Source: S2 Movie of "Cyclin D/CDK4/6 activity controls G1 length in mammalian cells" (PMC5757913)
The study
The authors build a fluorescent reporter of E2F activity (E2F transcription factors not held by the Rb protein) and follow it in single living cells, mostly REF52 rat fibroblasts, that are serum-starved into quiescence and then given serum.

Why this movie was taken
To compare the E2F reporter with a cell cycle marker in the same cells. The cells should be the REF52 dual-reporter line. Left panel: bright field. Middle (red): E2F1 activity, a nuclear, destabilised mCherry (half-life about 2 h) driven by a truncated human E2F1 promoter. Right (green): Geminin-GFP, a FUCCI-type marker controlled by protein breakdown, used as a marker of S phase entry. The printed clock (hr:min) runs from 00:00 to 24:30, 50 frames, so about 30 min apart. The caption does not say whether 00:00 is the moment of serum addition, and mentions no drug. No scale bar; the methods give a 20x objective.

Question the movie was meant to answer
How do the red and green signals change over time in individual cells, and how do they relate to each other?

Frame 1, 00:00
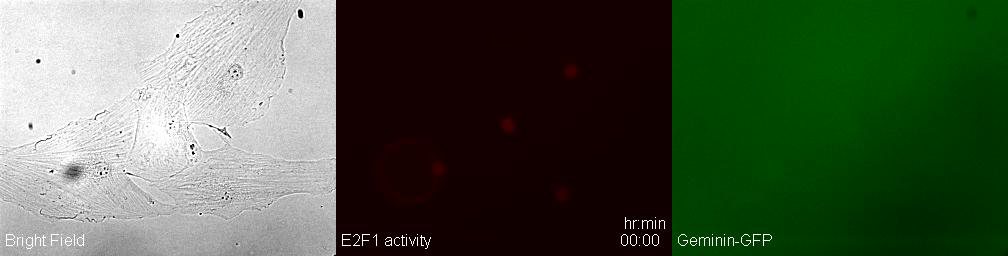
These flat, well-spread fibroblasts, with straight stress-fibre-like striations and nucleoli visible in their nuclei, are set up to report two steps on the way from quiescence into S phase. In resting cells, Rb and its relatives hold E2F and keep its target promoters low. In other work, serum activates cyclin D-CDK4/6 and then cyclin E-CDK2, which phosphorylate Rb; the freed E2F drives S phase genes, including cyclin E and E2F1 itself, so the switch reinforces itself. The mCherry reporter reads output from the E2F1 promoter, and its roughly 2 h half-life lets it fall as well as rise. Geminin-GFP reads protein breakdown: APC/C-Cdh1 destroys it in G0/G1, and it accumulates once that ligase is shut off near S phase entry. The movie can therefore show whether transcription leads degradation control, and by how long, in each cell.

At 00:00, four nuclei carry faint E2F1 reporter, so promoter output is low but not zero. No nucleus stands out in Geminin-GFP above the uneven background, which suggests APC/C-Cdh1 is still active. Both signals fit G0 or early G1, though one frame cannot separate these or show whether serum is already present. The faint ring near one nucleus is probably out-of-focus debris, not a cell.

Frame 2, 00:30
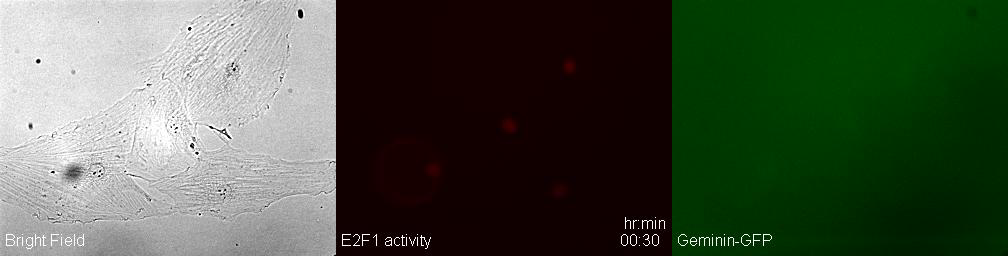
All four cells stay in the low-E2F, low-Geminin state. Each nucleus keeps its faint E2F1 reporter at about the same level, with differences too small to count as a rise or fall. This fits slow, continuing promoter output that roughly balances breakdown. The test is weak, though: with a 2 h half-life, a complete stop in synthesis would remove only about 16% of the mCherry in 30 min, which would be hard to see at this brightness.

No nucleus stands out in Geminin-GFP, so APC/C-Cdh1 is probably still destroying it. The Geminin-GFP panel dims slightly, but across cells and empty areas alike, so this is background fading rather than protein loss. The cells remain spread and attached, and their nuclei shift only slightly, as expected in living, crawling fibroblasts. If serum is already present, the lack of response is unsurprising, since Rb phosphorylation usually takes hours after stimulation in other fibroblast work.

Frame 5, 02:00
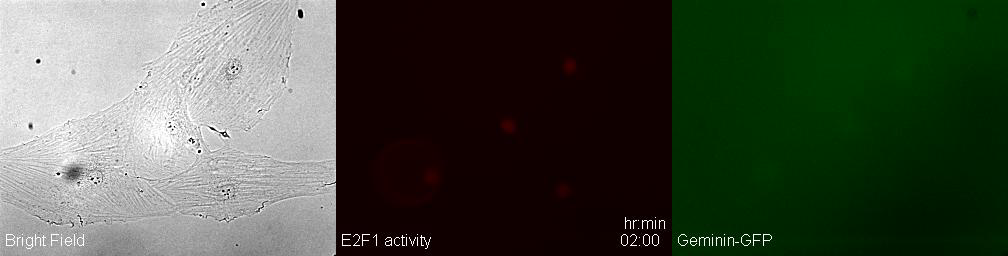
All four cells are still holding the low-E2F state, and this interval makes a stronger case for ongoing synthesis than the last one. With a half-life of about 2 h, a complete stop in production would have removed roughly 40% of the mCherry in these 90 min, yet each nucleus keeps a similar faint E2F1 reporter signal, varying no more than between neighbouring frames. The promoter is therefore probably still leaking slowly, with Rb-family proteins presumably restraining most E2F. A modest decline could still hide at this brightness.

Geminin-GFP shows no sustained rise. Very faint patches appear near some nuclei as the background varies and then dims, but they do not build up; they could be autofluorescence or a trace of reporter escaping APC/C-Cdh1. The cells stay spread, with stress fibres intact and edges shifting slightly, so they are alive and motile without visible cell cycle progress.

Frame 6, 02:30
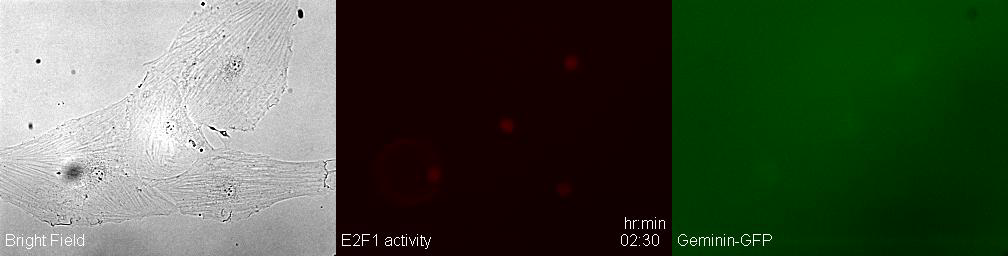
All four cells remain in the low-E2F, low-Geminin state, with no sign yet of the switch toward S phase. Each nucleus keeps its faint E2F1 reporter within the frame-to-frame variation, so slow promoter output is probably still replacing the mCherry that is degraded.

The Geminin-GFP panel brightens, but over cell-free areas as well as cells, so this is a background change and not APC/C-Cdh1 letting go of Geminin. The background jumps from frame to frame yet remains below its starting level, so fluctuation rides on a general fading. The very faint patches near some nuclei persist without clearly gaining contrast against their surroundings.

A ragged margin appears at the narrow tip of the lower right-hand cell, perhaps its own leading edge spreading or a neighbour arriving. Such edge activity shows that the cytoskeleton is working, but it does not by itself reveal cell cycle entry or serum addition.

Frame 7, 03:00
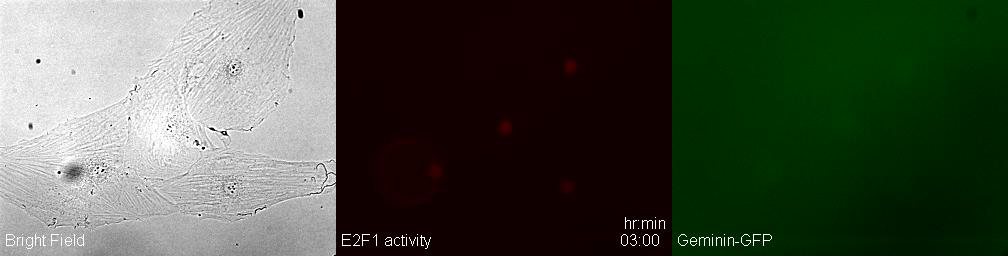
All four cells stay in the low-E2F, low-Geminin state, and the case for slow, continuing promoter output grows stronger. If mCherry synthesis had stopped at 00:00, only about 35% would be left by now, yet each nucleus keeps a faint E2F1 reporter signal close to its starting level. Some E2F1 promoter activity therefore probably persists while Rb-family proteins hold back most E2F, although a small drift in either direction would not show.

The Geminin-GFP panel dims again across cells and empty areas alike, so it reports no change in degradation, and no nucleus emerges that would suggest APC/C-Cdh1 is switching off.

The nuclei shift slightly in different directions, so the cells are moving individually rather than drifting together with the stage. At the tip of the lower right-hand cell, the ragged margin has become looped, consistent with an active, ruffling edge, but whether it belongs to this cell or an arriving neighbour is still unclear.

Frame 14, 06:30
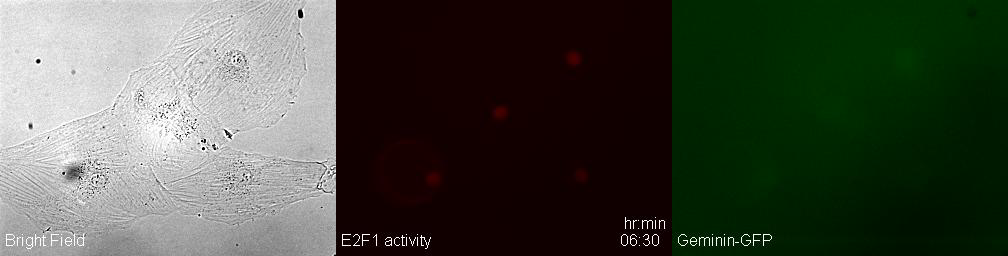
The low-E2F state begins to loosen in some cells while their cytoplasm also changes. The E2F1 reporter creeps up in the upper nucleus, to about a quarter to a third above its level in the first three hours, and by about a fifth in the lower-left one; the central and lower-right nuclei stay within their variation. With a 2 h half-life, a level that rises means synthesis now exceeds loss, so promoter output is increasing modestly. Partial relief from Rb-family proteins is a likely cause, though no switch-like jump occurs.

Granules gather around the nuclei: in the upper cell a thin halo becomes a dense cluster, clear by about 05:00 and massed on one side of the nucleus by 06:30, and its neighbours also become more granular. These are probably endosomes, lysosomes or other organelles. Growing uptake and metabolism after serum could do this, but so could stress or imaging, so it does not date serum addition. A small focus change may exaggerate it.

A weak, blurred Geminin-GFP patch lies over the upper nucleus, with a fainter one over the central cell. Perinuclear autofluorescence or a trace of Geminin could explain it, so APC/C-Cdh1 inactivation is not shown.

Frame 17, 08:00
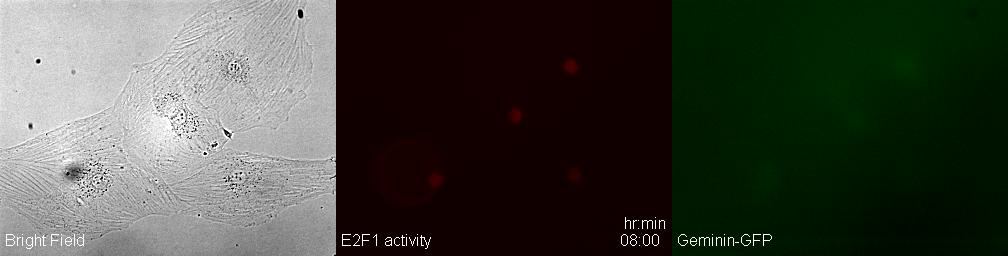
The central cell is moving its nucleus within its cytoplasm. Its reporter-marked nucleus changes little at first, then shifts by most of a nuclear width between 07:30 and 08:00. It ends up between perinuclear granule clusters that split and regrouped, beside a smooth, granule-poor zone. In other fibroblasts, microtubule motors and actin move nuclei and organelles at such speeds, so this is probably cytoskeletal repositioning and not cell cycle progress.

The modest E2F1 reporter rise is holding in the upper nucleus, about 40% above its early level, and in the lower-left one, about 30% above. The central and lower-right nuclei show no lasting rise, and the lower right stays the dimmest. Promoter output therefore differs between cells in both level and timing.

The faint Geminin-GFP patch in the central cell fits the granules better than the nucleus: at 07:30 part of it lies beside the nucleus, over a granule cluster. That makes autofluorescent organelles likelier than Geminin there, although the upper cell's patch remains ambiguous. APC/C-Cdh1 is probably still active.

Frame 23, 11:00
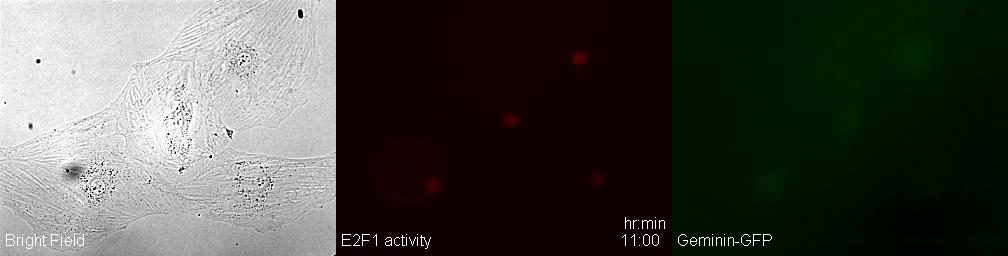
The upper and lower-left cells are climbing slowly out of the low-E2F state, without a sharp switch. By 11:00 the E2F1 reporter stands about 1.6 times its early level in the upper nucleus and nearly 1.4 times in the lower-left one, while the central and lower-right nuclei have gained little. Such a sustained gain requires higher promoter output and fits partial release of E2F from Rb. In other cells, E2F can rest for hours in a reversible, intermediate state before full activation (PMC11236703), so this climb need not mean commitment.

Blurred Geminin-GFP patches over the upper and lower-left nuclei persist and stand out better by 11:00, although a dimming background accounts for part of that. They follow the nuclei, so slow Geminin accumulation is possible. But they look broader than the reporter nuclei, and granules now ring those nuclei more evenly, so perinuclear autofluorescence fits as well. Loss of APC/C-Cdh1 activity is not established.

The central cell's nucleus swings toward the lower cells, then partly back, as folds form in its cytoplasm, probably through actomyosin contraction. The lower-right nucleus travels with its granules along its cell's long axis.

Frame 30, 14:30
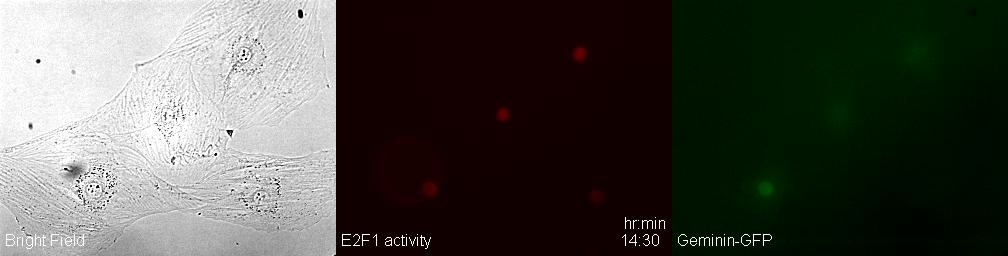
The lower-left cell is the first to cross into a state where Geminin survives, so APC/C-Cdh1 has probably been shut off there, around S phase entry. Its blurred Geminin-GFP patch sharpens into a compact spot matching the nucleus by 13:00, then brightens steadily to 14:30 without a matching rise in background. Part of the earlier patch may therefore have been early Geminin. In other work, cyclin E/A-CDK2 and Emi1, an E2F target, inactivate Cdh1.

This cell shows no sharp E2F1 reporter surge, but its reporter had climbed to about 1.5 times its early level by 12:30 and reaches nearly 1.8 times by 14:30, so a gradual E2F rise precedes and accompanies Geminin. Its nucleus is not the brightest: the upper one has doubled, yet keeps a diffuse Geminin-GFP patch. The central and lower-right nuclei have also begun to rise, by about a third, and the central Geminin-GFP patch strengthens a little while the lower right still shows none. E2F output is therefore increasing across the group, but Geminin onset differs between cells.

The upper cell draws granules into a trail leading from its nucleus toward the central cell, probably along microtubules.

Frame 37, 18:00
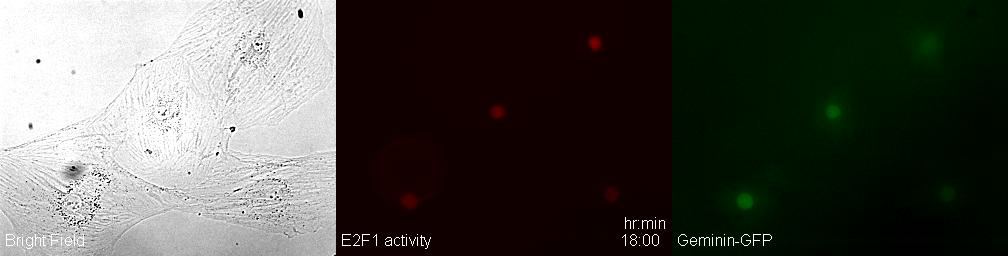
Two more cells now let Geminin survive, so APC/C-Cdh1 is probably shutting off in them near S phase entry. The central cell's diffuse Geminin-GFP patch becomes a compact spot matching its nucleus by 17:00, about 4 h after the lower-left cell did the same. The lower-right nucleus emerges faintly at 17:00 and is distinct by 18:00, while the lower-left one brightens further.

The E2F1 reporter keeps climbing in all four cells. As Geminin emerges, the central and lower-right nuclei stand at roughly 1.4 to 1.6 times their own early reporter level, much as the lower-left one did. The lower-right cell nevertheless carries the weakest reporter in absolute terms, whereas the upper cell, brightest at over twice its early level, keeps only a broad, blurred Geminin-GFP patch. Absolute promoter output therefore does not predict the order of Geminin onset. Differences in reporter copy number or integration site could explain this, as could differing thresholds for CDK2 or Emi1 to inactivate Cdh1.

The upper nucleus shifts away from its granule trail and the lower-left nucleus also migrates, so cytoskeletal repositioning continues alongside cell cycle progress.

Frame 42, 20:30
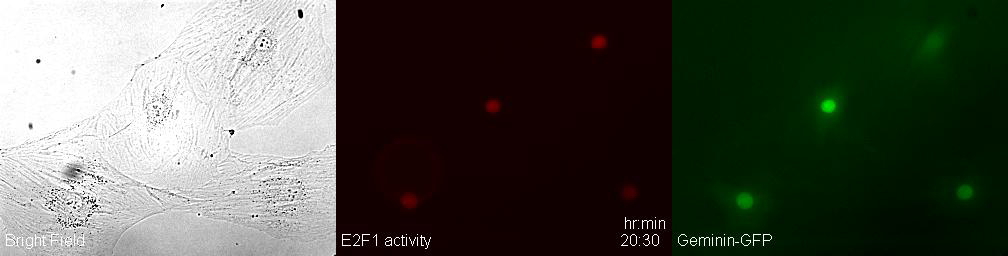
The central cell has probably moved well past APC/C-Cdh1 shutoff: its nuclear Geminin-GFP climbs through the whole interval, about threefold, and overtakes the lower-left cell by 19:00, far exceeding the rise in background. The lower-right nucleus also gains about threefold but stays dimmer, while travelling with its granules along the cell's long axis. The lower-left cell, first to start, gains only about a third, little beyond the background, so its Geminin synthesis and loss may be nearing balance. Differences in reporter expression or residual degradation could set these unequal rates.

The E2F1 reporter rises further in all three, by roughly a quarter to a third, so the promoter is still active after Geminin appears. That is small beside the threefold Geminin gain in two of them, as expected if Geminin accumulation is governed mainly by protein stability.

The upper cell, still brightest in E2F1 reporter, has no compact Geminin nucleus. Its blurred patch brightens and by 20:30 stretches along the granule-rich cytoplasm, which suggests autofluorescence. But the patch peaks over the nucleus, so a little Geminin cannot be excluded and Cdh1 status there is open. All four cells remain flat and in interphase.

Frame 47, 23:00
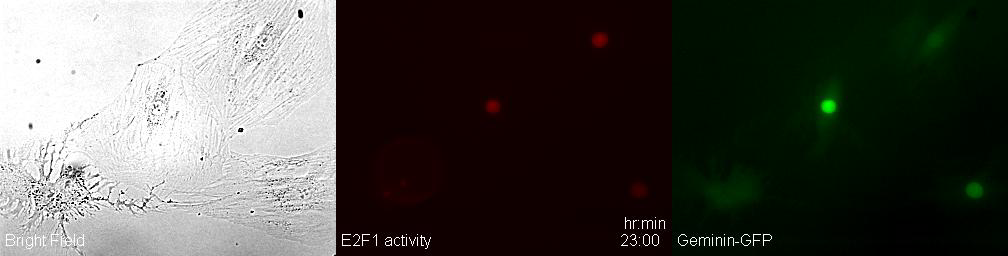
The lower-left cell, first to accumulate Geminin, has probably entered mitosis about 10 h after Geminin emerged there, a plausible S-plus-G2 length. Between 22:00 and 22:30 it abruptly pulls in its flat cytoplasm, leaving thin branched fibres, while its Geminin-GFP changes from a compact nucleus to a faint haze over the cell body, as if the nuclear envelope had broken down. Its E2F1 reporter spot also vanishes, too fast for a 2 h half-life, so mCherry most likely dispersed rather than decayed.

By 23:00 the Geminin haze is weaker and two tiny E2F1 reporter spots appear. Daughter nuclei reimporting mCherry while APC/C destroys Geminin would fit, but the cell is ragged and no two chromosome masses are resolved. Death with nuclear rupture and fragmentation therefore remains possible.

The central and lower-right cells stay spread with nuclear Geminin-GFP, so they have not followed. The upper cell keeps its E2F1 reporter without a compact Geminin nucleus.

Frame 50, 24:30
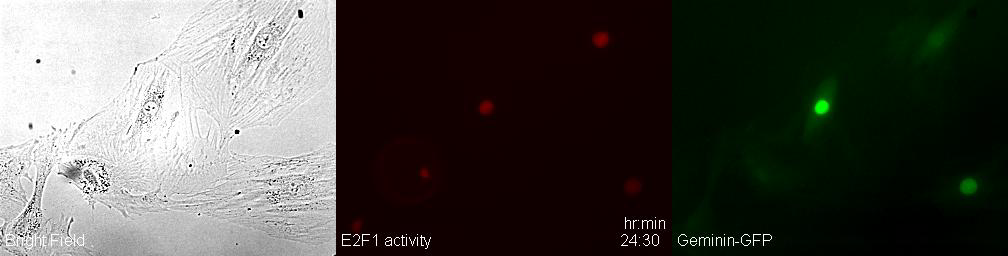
The lower-left cell has completed mitosis, which settles the doubt at 23:00 in favour of division rather than death. By 23:30 two granule-filled daughters are joined only by a narrow strand; by 24:00 a cell-free gap separates much of their bodies. One elongates and migrates away, while the other stays compact and has not yet respread.

Each daughter keeps a small nuclear E2F1 reporter spot that brightens sharply by 23:30, as expected if re-formed nuclei reimport mCherry. By 24:30 the two nuclei together carry about as much as the mother's nucleus at 22:00, although a 2 h half-life would leave about 40% of inherited protein. Promoter output therefore probably continues, unless mCherry decay slowed in mitosis or nuclear shape inflates the signal. Neither nucleus contains compact Geminin-GFP; a faint haze stops falling after 23:30 and is probably mostly autofluorescence. APC/C, probably with Cdc20 and then Cdh1, has presumably destroyed Geminin, resetting the daughters to a G1-like state.

The central and lower-right cells remain in interphase with nuclear Geminin, while the upper cell keeps its E2F1 reporter without a compact Geminin nucleus. E2F1 reporter is thus present before, during and after Geminin's rise and fall, so the two report separable controls.

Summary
These fibroblasts leave a low-E2F, low-Geminin state gradually and at different times. In the accepted model, CDKs phosphorylate Rb and free E2F to drive S phase genes, and APC/C-Cdh1 is shut off hours later so that Geminin survives (PMC7576148). At 00:00 all four nuclei carry faint E2F1 reporter, and its persistence despite a 2 h half-life means continuing promoter output. It then climbs in every cell without a sharp jump, first in the upper and lower-left nuclei from about 05:00, later in the central and lower-right from about 13:00. The upper nucleus nearly triples, the lower-left more than doubles before mitosis, and the other two double. Granules gather around the nuclei by 05:00-06:30.

Geminin-GFP becomes compact and nuclear in the lower-left cell by 13:00, then emerges in the central and lower-right cells at about 17:00. The lower-left cell enters mitosis around 22:30, loses nuclear Geminin, and forms two daughters by 23:30-24:00. The upper cell never shows compact Geminin.

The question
Largely answered for order, not for cause. The E2F1 reporter rises first: a sustained gain of about a fifth precedes nuclear Geminin by roughly 3-4 h in the central and lower-right cells and 7-8 h in the lower-left, where the reporter is then 1.4-1.6 times its starting level. Geminin-GFP follows more steeply, from undetectable to bright within a few hours (17:00-20:30 in the central cell), as expected if degradation stops. Both then rise together, and they part at division: at 24:30 the daughters keep E2F1 reporter without compact nuclear Geminin. E2F1 output thus comes first but does not guarantee Geminin, as the upper cell shows. With dim reporter, fluctuating background, four cells and an unknown serum time, the lags are approximate, and the movie cannot show that E2F causes Geminin onset.

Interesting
1. The upper cell has the brightest and most increased E2F1 reporter, yet no compact Geminin by 24:30. It may be held in an intermediate, reversible E2F state like that seen in other cells (PMC11236703), with CDK2 or Emi1 too low to inactivate Cdh1, or it may express little Geminin-GFP. The lack of a compact spot is firm, but its blurred patch peaks over the nucleus, so a little Geminin is possible. EdU labelling with a CDK2 sensor, then Cdh1 inhibition, would separate these.

2. Granules cluster around the nuclei by 06:30, well before compact Geminin, and some diffuse green signal follows them. They may be lysosomes or endosomes responding to serum, or to imaging stress. The clustering is clear, its identity and trigger are not. LysoTracker, cells lacking Geminin-GFP, and unstimulated imaged controls would test this.

3. The central cell starts Geminin later but overtakes the lower-left cell by 19:00, while the lower-left one plateaus before dividing. Reporter expression or residual APC/C activity may differ. I am fairly sure of the order, unsure of the cause. Comparing decay after a cycloheximide block and reporter mRNA per cell would distinguish them.

